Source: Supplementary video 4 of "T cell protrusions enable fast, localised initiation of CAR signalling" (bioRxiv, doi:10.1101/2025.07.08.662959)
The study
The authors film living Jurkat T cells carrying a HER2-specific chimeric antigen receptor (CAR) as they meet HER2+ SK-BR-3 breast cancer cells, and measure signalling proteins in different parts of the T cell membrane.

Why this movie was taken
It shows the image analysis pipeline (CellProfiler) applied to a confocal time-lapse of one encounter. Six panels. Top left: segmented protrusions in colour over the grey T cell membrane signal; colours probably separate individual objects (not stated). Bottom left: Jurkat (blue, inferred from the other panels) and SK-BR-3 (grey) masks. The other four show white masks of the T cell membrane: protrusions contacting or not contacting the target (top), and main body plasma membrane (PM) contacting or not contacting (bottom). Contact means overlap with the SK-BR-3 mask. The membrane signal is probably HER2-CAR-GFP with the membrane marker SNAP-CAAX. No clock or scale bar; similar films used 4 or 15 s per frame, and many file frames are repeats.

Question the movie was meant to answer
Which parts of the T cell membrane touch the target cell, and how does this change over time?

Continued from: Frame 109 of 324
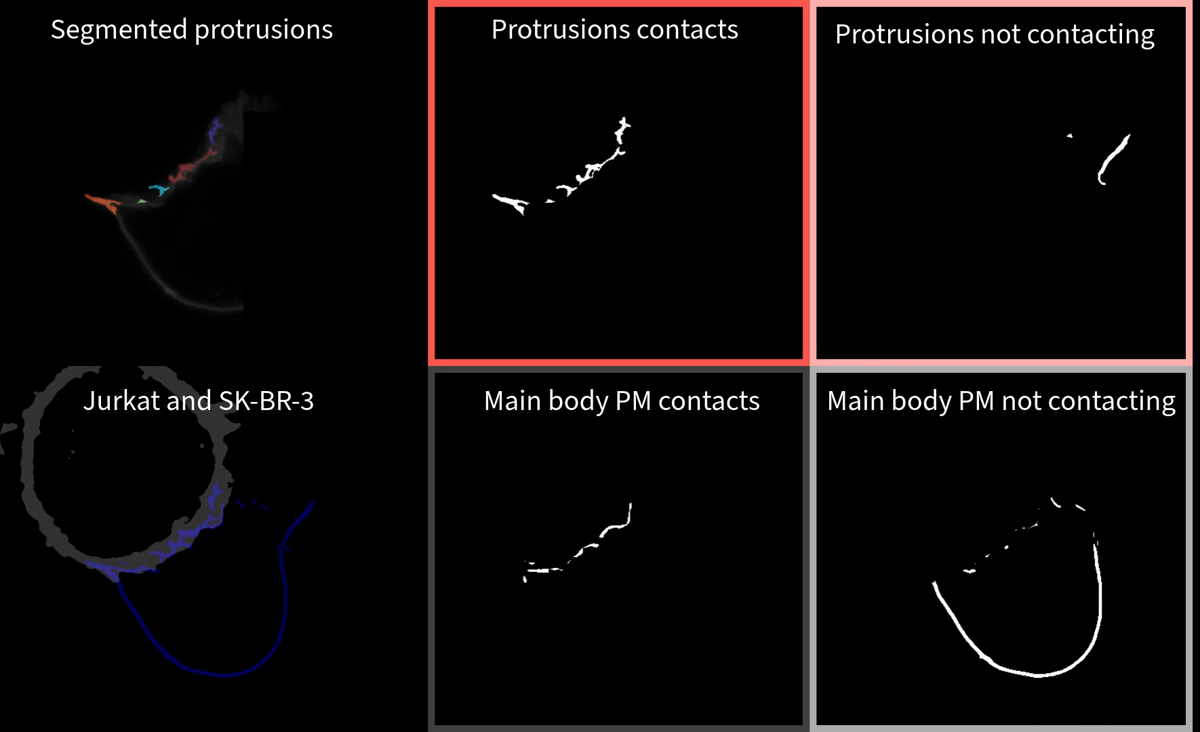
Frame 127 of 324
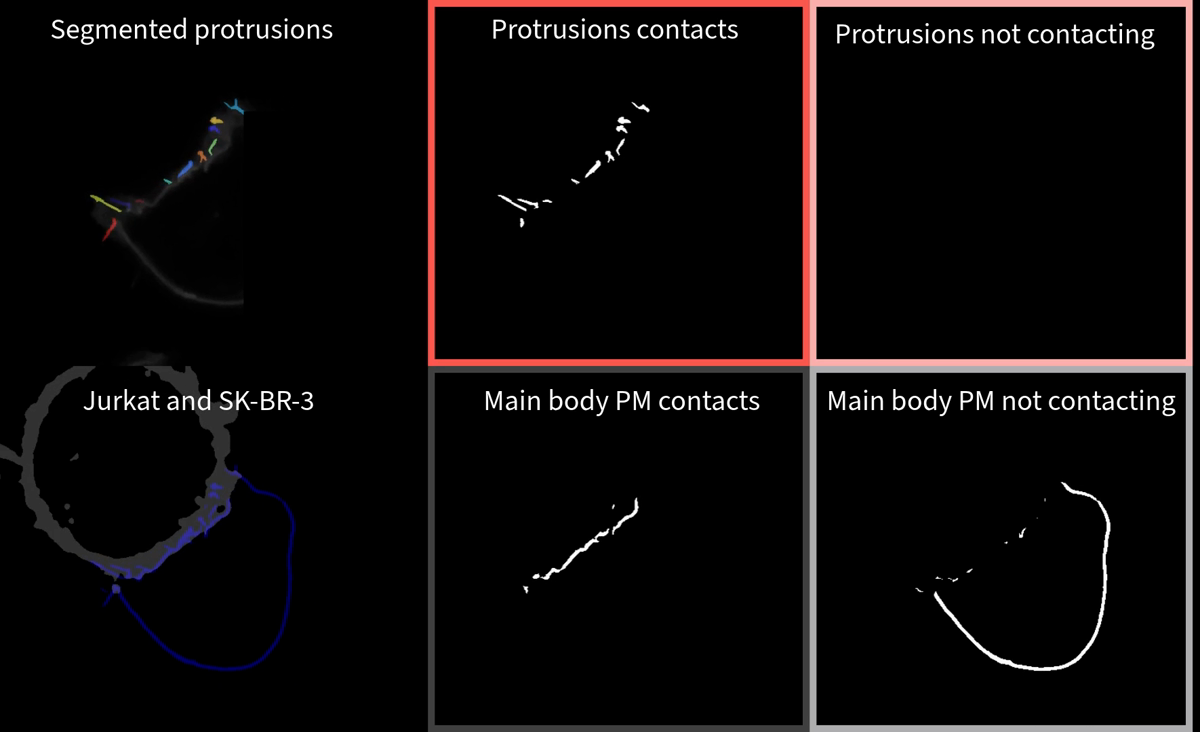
The T cell now closes its second shoulder over the contact, so the body reaches the SK-BR-3 cell at both rims and the half-dome seen earlier becomes rounder and more complete. The long free protrusion disappears quickly, then the broken body margin there joins into a smooth curve that meets the target after a brief kink. The protrusion may have retracted, been absorbed into the shoulder or been relabelled as body; cortical tension probably smooths the outline.

Along the interface, main-body membrane joins early into a straighter, nearly continuous line and stays that way, while protrusion contact breaks into short pieces. This suggests ruffles flattening as the body presses in, but a similar shift reversed before. Protrusions still lead at the shoulder rim, where contact creeps farther up the target's edge.

The free-protrusion mask is empty at the end, but the T cell has not stopped protruding elsewhere: the membrane image shows a faint process on the flank below the fan that the analysis misses. A new spur nearer the fan counts as contact only through a speck detached from the main target mask, so that touch is doubtful.

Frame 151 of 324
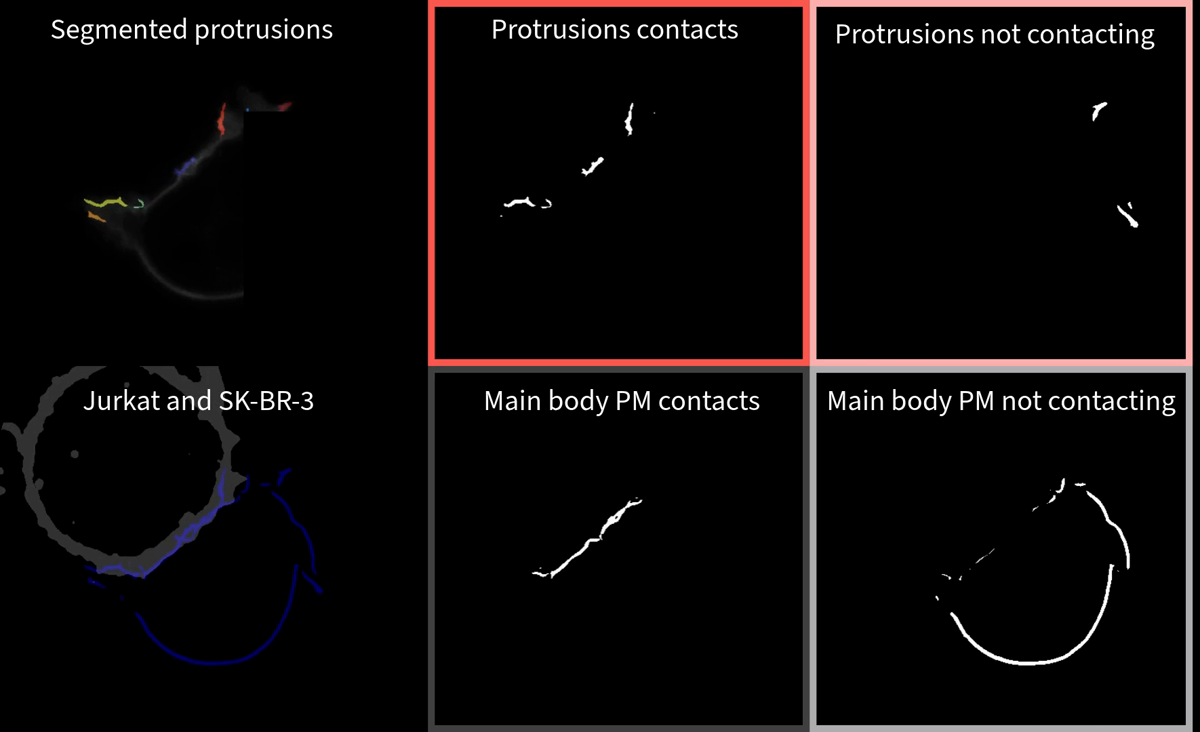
The T cell keeps its SK-BR-3 contact steady while ruffling strongly at both edges, so adhesion has not confined protrusion to the interface. The smooth far shoulder first breaks up, then draws out into a pointed process. Its tip sweeps rearward along the flank as the margin behind it bulges into an overhanging lobe. This suggests a lamellar fold carried back by cortical flow, although a bleb or neighbouring membrane entering the plane could look similar. Another free process then appears near the shoulder rim.

Main-body contact stays nearly continuous at about the same length, making it more likely that the flattening is real. Protrusion contact shortens by about a third and gathers from many pieces into a patch at each rim and one between, as expected if central ruffles flatten while the edges stay active.

At the fan, the body margin opens into a broad, ragged veil with spikes at its edge, most of it missing from the masks. Small free processes there come and go as parts of this veil. The inward rounding of the segmented flank is therefore not a loss of the foothold: membrane is spreading out there, probably as a lamella or a sheet cut obliquely.

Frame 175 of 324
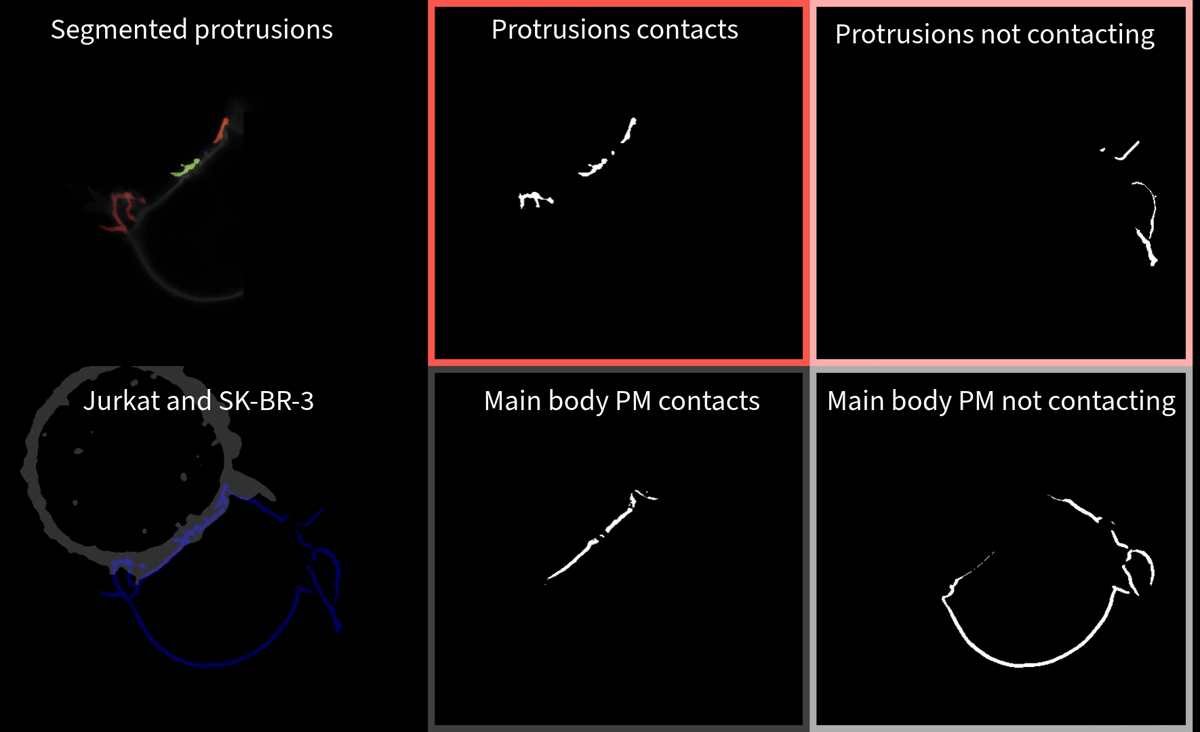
The T cell keeps its body flattened on the SK-BR-3 cell while its free membrane folds more strongly at the far flank. Main-body contact stays a nearly straight line with a few breaks, and the free fragments beside it dwindle, as expected if the body is closely apposed. Protrusion contact keeps its three-patch pattern, although the central patch lengthens, so ruffles there are not simply disappearing.

At the far shoulder, a free process moves from the rim toward the flank, while the flank process forks, lengthens, nearly vanishes from the protrusion mask and returns beside a closed loop. The rearward shift supports cortical flow, and the loop favours a lamellar fold over a simple bleb, though the brief loss may be relabelling.

At the fan, the ragged veil persists for most of this time, and processes segmented within it bend into a branched hook, probably thickened ridges of the sheet. The veil then shrinks and the body margin rejoins the rim at a sharp corner, so body and lamella look continuous there. The target's late projection along the opposite shoulder adds a little body contact, but signal bleed-through could explain it.

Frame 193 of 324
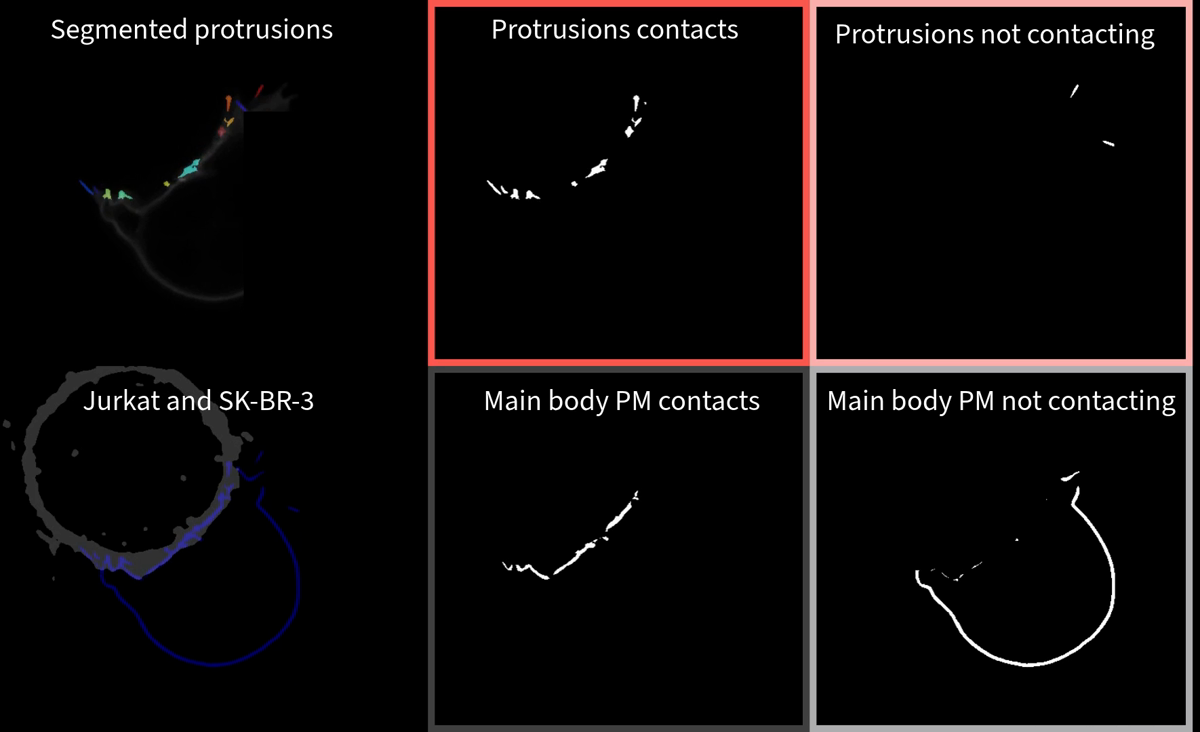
The T cell smooths its far flank while extending both rims along the SK-BR-3 cell, bringing outward spreading back to the fore. The flank folds collapse first near the shoulder, leaving a short V-shaped spur at their rear edge, which then disappears into a rounded margin. This fits folds being carried back by cortical flow and reabsorbed under tension, and they might supply membrane for spreading, although leaving the optical plane could look similar.

At the fan, the branched hook gives way to a body margin reaching farther along the target, and main-body contact extends outward there behind small contacting processes. The hook was therefore probably the edge of a lamella, now counted as body. At the opposite shoulder, contact climbs the target's edge as short pieces, and small free processes reappear beside a newly kinked margin.

The target's projection there shrinks away, so its added body contact was transient. The central protrusion patch shortens but persists, and the rear stays put, so spreading now occurs mainly at the rims.

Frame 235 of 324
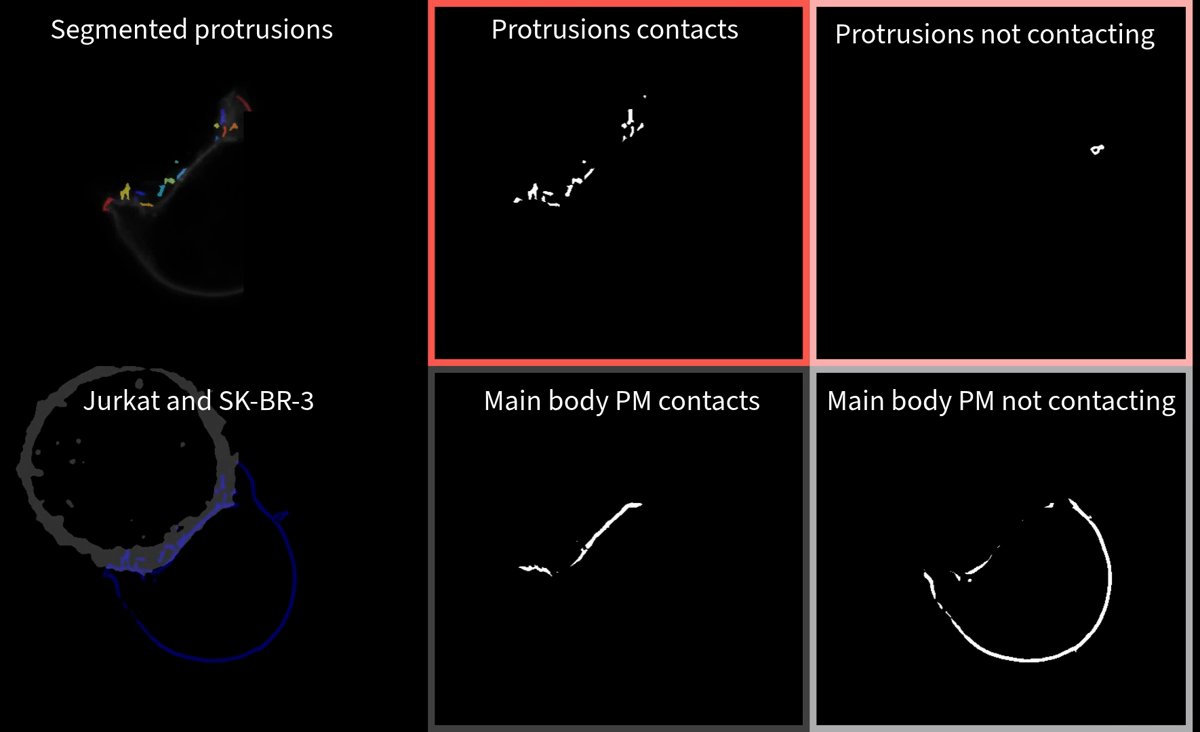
The T cell is flattening its contact with the SK-BR-3 cell and resculpting both rims: the outward spreading is held at the far shoulder but reversed at the fan. At the far shoulder, protrusion contact stays as high on the target's edge as before. A long process bridging from the target joins the body margin, passes through a forked stage, and becomes a smooth slope before bowing inward again. A small free loop remains on the flank. The process was probably the edge of a lamella being absorbed into the shoulder, with cortical tension smoothing it.

At the fan, outer contacts hold for a time, then withdraw inward to about where they were before the last advance, and the notched flank rounds out. This fits mild retraction, though processes could have left the optical plane.

The central protrusion patch breaks up, its remaining pieces lying toward the fan, while body membrane forms an almost continuous straight line toward the shoulder. Ruffles are probably flattening there, but body contact is broken near the fan. The target's edge straightens alongside, so both cells may be deforming under adhesion or pushing.

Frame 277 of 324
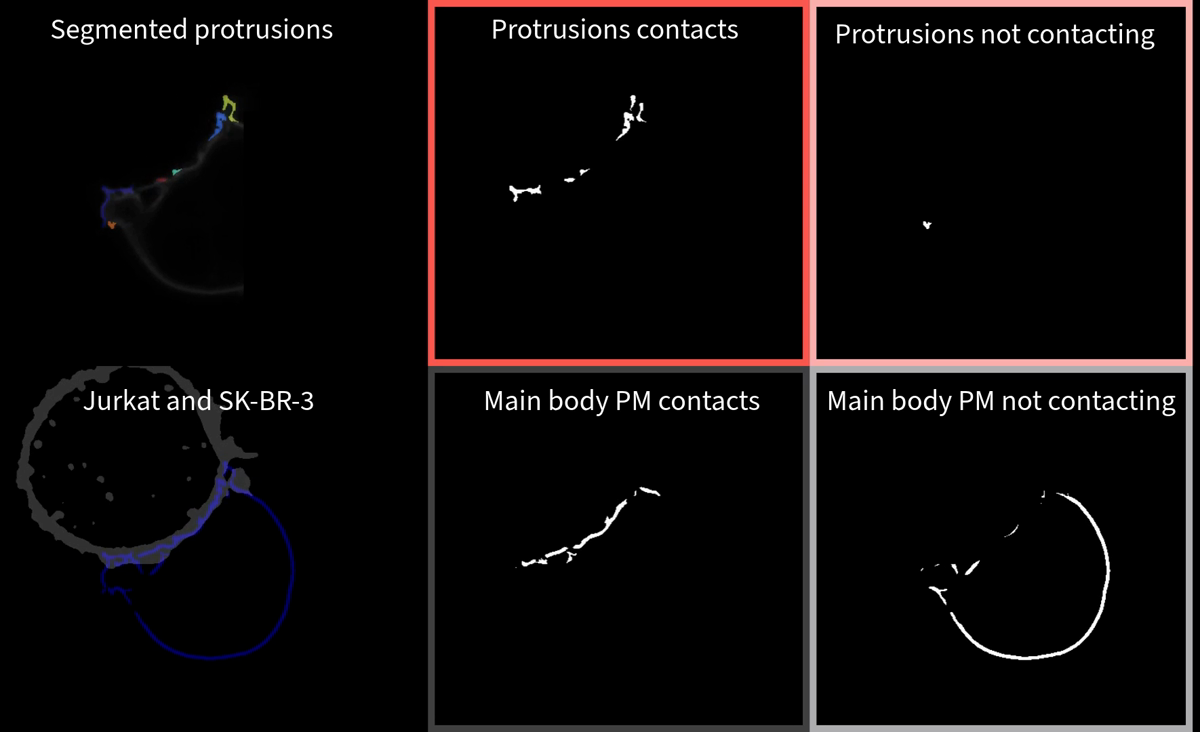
The T cell folds its membrane at the fan end, where the body starts to stand off from the SK-BR-3 cell behind a wall that still touches it. The margin there splits around a hollow pocket: an outer wall lies on the target and an inner wall joins the body. Main-body contact becomes nearly complete partly because this outer wall is counted as body, so it does not simply mean a body pressed flat. Along the same wall protrusion contact repeatedly lengthens and shortens, ending as two small pieces centrally, which suggests relabelling as much as ruffle flattening. At the rim, contacting protrusions re-form after a brief loss and free ones come and go, so adhesion is still being remodelled.

At the far shoulder, the inward-bowed margin briefly bulges up beside free processes, then settles into a smooth, rounder outline as the flank loop disappears, probably under cortical tension. Body contact there edges slightly outward rather than retreating, and protrusion contact higher on the target joins into a branched, persistent patch. The target grows a pointed projection and a rounded lobe, which the T cell margin meets. Target ruffling or pulling could explain this; bleed-through remains possible.

The interface curves around the target again, so the straightening I noted was transient. The rear stays put.

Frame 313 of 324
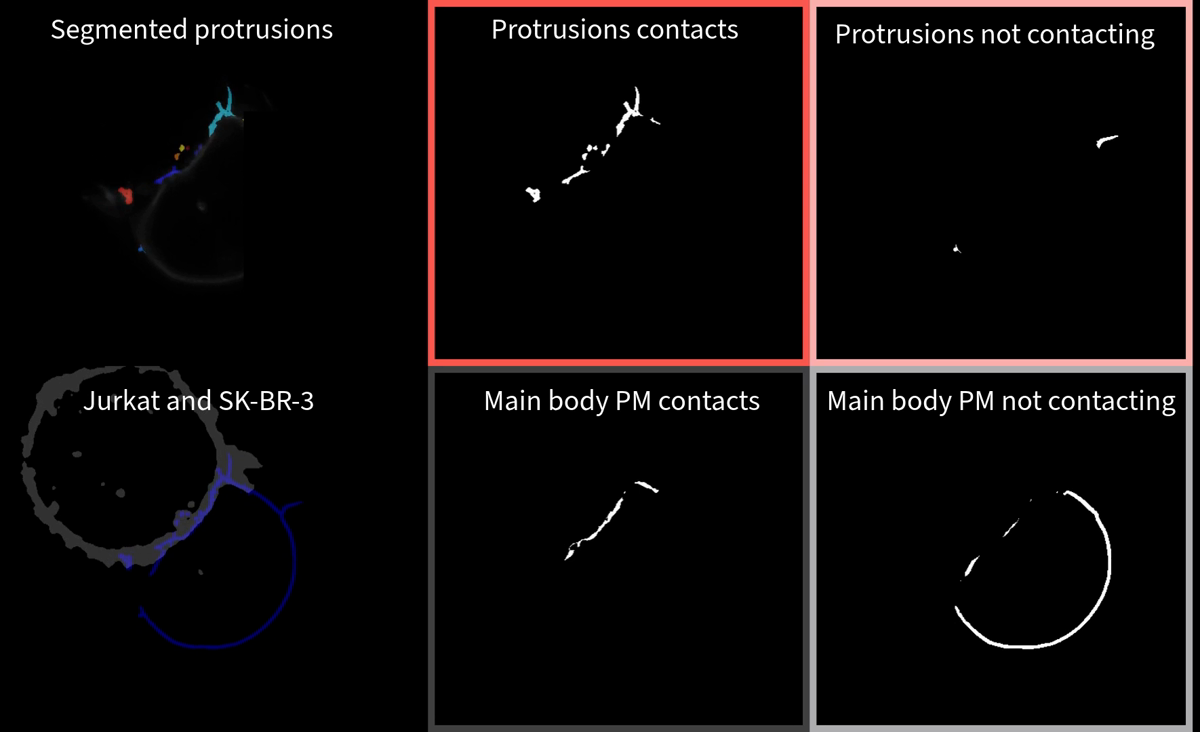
The T cell pulls its body away from the fan end of the contact, leaving a small foothold on the SK-BR-3 cell. The pocket's outer wall disappears first, leaving the inner wall as the body's edge, so the span of body contact shortens by about a quarter. A compact patch of protrusion contact stays isolated at the same place on the target. The membrane image shows the body curving inward short of this patch, so this is not just a mask gap. Cortical tension probably rounds the body against local adhesion. Dim membrane lies around and below the patch, so it could be a tether connected outside the optical plane; membrane left behind is also possible, since T cells can deposit microvillus-derived particles on antigen-bearing cells (PMC6128830).

Protrusion contact regrows centrally, which weakens my idea of lasting ruffle flattening. Some pieces ring a gap on the inner side of the target's rim; they could be T cell membrane poking in, membrane taken up by the target, or overlapping signal. At the far shoulder, contact lengthens into a forked process as the target's projection and lobe merge around it, so both membranes may be interlocking. Late on, a new free protrusion grows from the far flank, showing that protrusive activity continues away from HER2.

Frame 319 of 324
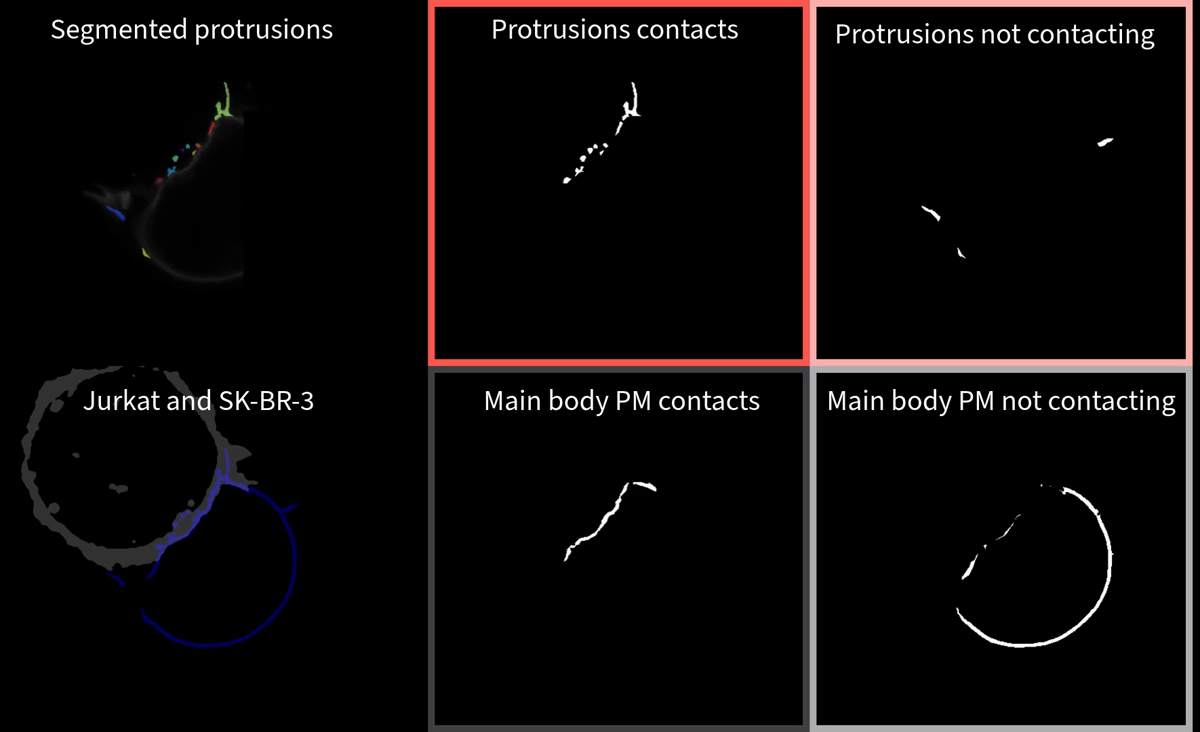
The T cell keeps membrane at its fan-end foothold on the SK-BR-3 cell, although the analysis no longer counts it, while its body presses more continuously against the rest of the interface. The isolated contact patch vanishes from the mask and a short free process is marked just outside the target's edge. Yet the membrane image still shows bright, forked membrane at the patch's old position, overlapping the target and at least as bright as the rear cortex. The segmentation has therefore probably picked a neighbouring process instead, and detachment is not supported. Whether this membrane is still tethered to the body stays open.

Centrally, main-body contact closes its gaps into a nearly unbroken line up to the far shoulder, while the larger protrusion pieces break into a row of dots, several still on the inner side of the target's rim. Ruffles are probably flattening again, but this balance has reversed repeatedly. The shoulder's forked process thins yet keeps its hold, with the target's projection now notched beside it.

The new far-flank protrusion shortens, and the rear stays still. The synapse is still being remodelled, with body contact centrally and protrusive contact at the shoulder and probably at the fan.

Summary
The HER2-CAR T cell probes with thin protrusions and sheets, engages the SK-BR-3 cell, then brings its body in behind them. In other work, synapses begin as actin-rich interdigitations and need ZAP-70 activity to flatten (PMC3936284); this movie shows only membrane shape and overlap. There is no clock: the file holds 54 separate images, each repeated about six times, so times are file frames.

At frame 1 the T cell touches nothing. A protrusion tip makes the first detected contact by frame 7, further protrusions join by 31, and a nearly continuous line forms by 43 along a sheet already visible at 37. The body draws up by 61 and adds broad contact by 73. It spreads to both rims by 127, giving a rounded dome on the target. From 133 to 169 the fan end opens into a ragged veil while the far flank folds; by 193 both have smoothed and contact reaches farther along the target. A pocket forms behind the fan from 241, and by 295 the body has left that end. At 319 body and protrusion contact persist centrally and at the shoulder, so the synapse remains dynamic.

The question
Protrusive membrane touches first and dominates early contact (frames 7–61). Main-body membrane is nearly equal at 67–73, falls to about a third of the protrusion length at 91, and from 127 the two are broadly similar, with the balance swinging. By 193 a long body line runs beside protrusion patches at both rims and the centre; at 319 a nearly unbroken line lies beside protrusion dots. The rear and most of the flanks stay free.

The movie answers this partly. The sequence is clear, but it shows one cell in one plane and contact is mask overlap rather than binding. The masks also miss dim sheets (37, 61–91, 133–169) and some protrusion shafts, and folded membrane may switch class.

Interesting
First, membrane stays on the target after the body withdraws at the fan end (295–319). At 319 it leaves the contact mask but is still visible over the target. It could be an adhesive tether or membrane left behind. The withdrawal and persistence are fairly certain, the connection is not. Fast 3D imaging would show whether it stays connected; photobleaching the T cell body would test membrane continuity.

Second, folds on the free far flank move rearward (139–163) and are smoothed away by 187, while the veil at the fan shrinks by 175. Contact then extends at both rims (181–193), so folds may supply membrane for spreading. I am moderately sure of the movement and order, but not of the cause. F-actin imaging with myosin II or Arp2/3 inhibition would test flow, and 3D surface-area measurements the membrane supply.

Third, the target mask gains projections beside T cell protrusions (19, 73, 163–187, 244–319). Heavy bleed-through is unlikely, because the T cell's rear and free flank cortex does not appear in that mask, and a companion film from the study shows SK-BR-3 projections meeting the T cell. Small specks under T cell processes (127) and inside its body (313) mean local leakage or transferred membrane remains possible. My confidence in target ruffling or pulling is moderate. Singly labelled controls would measure leakage; inhibiting actin in the target alone would test its part.

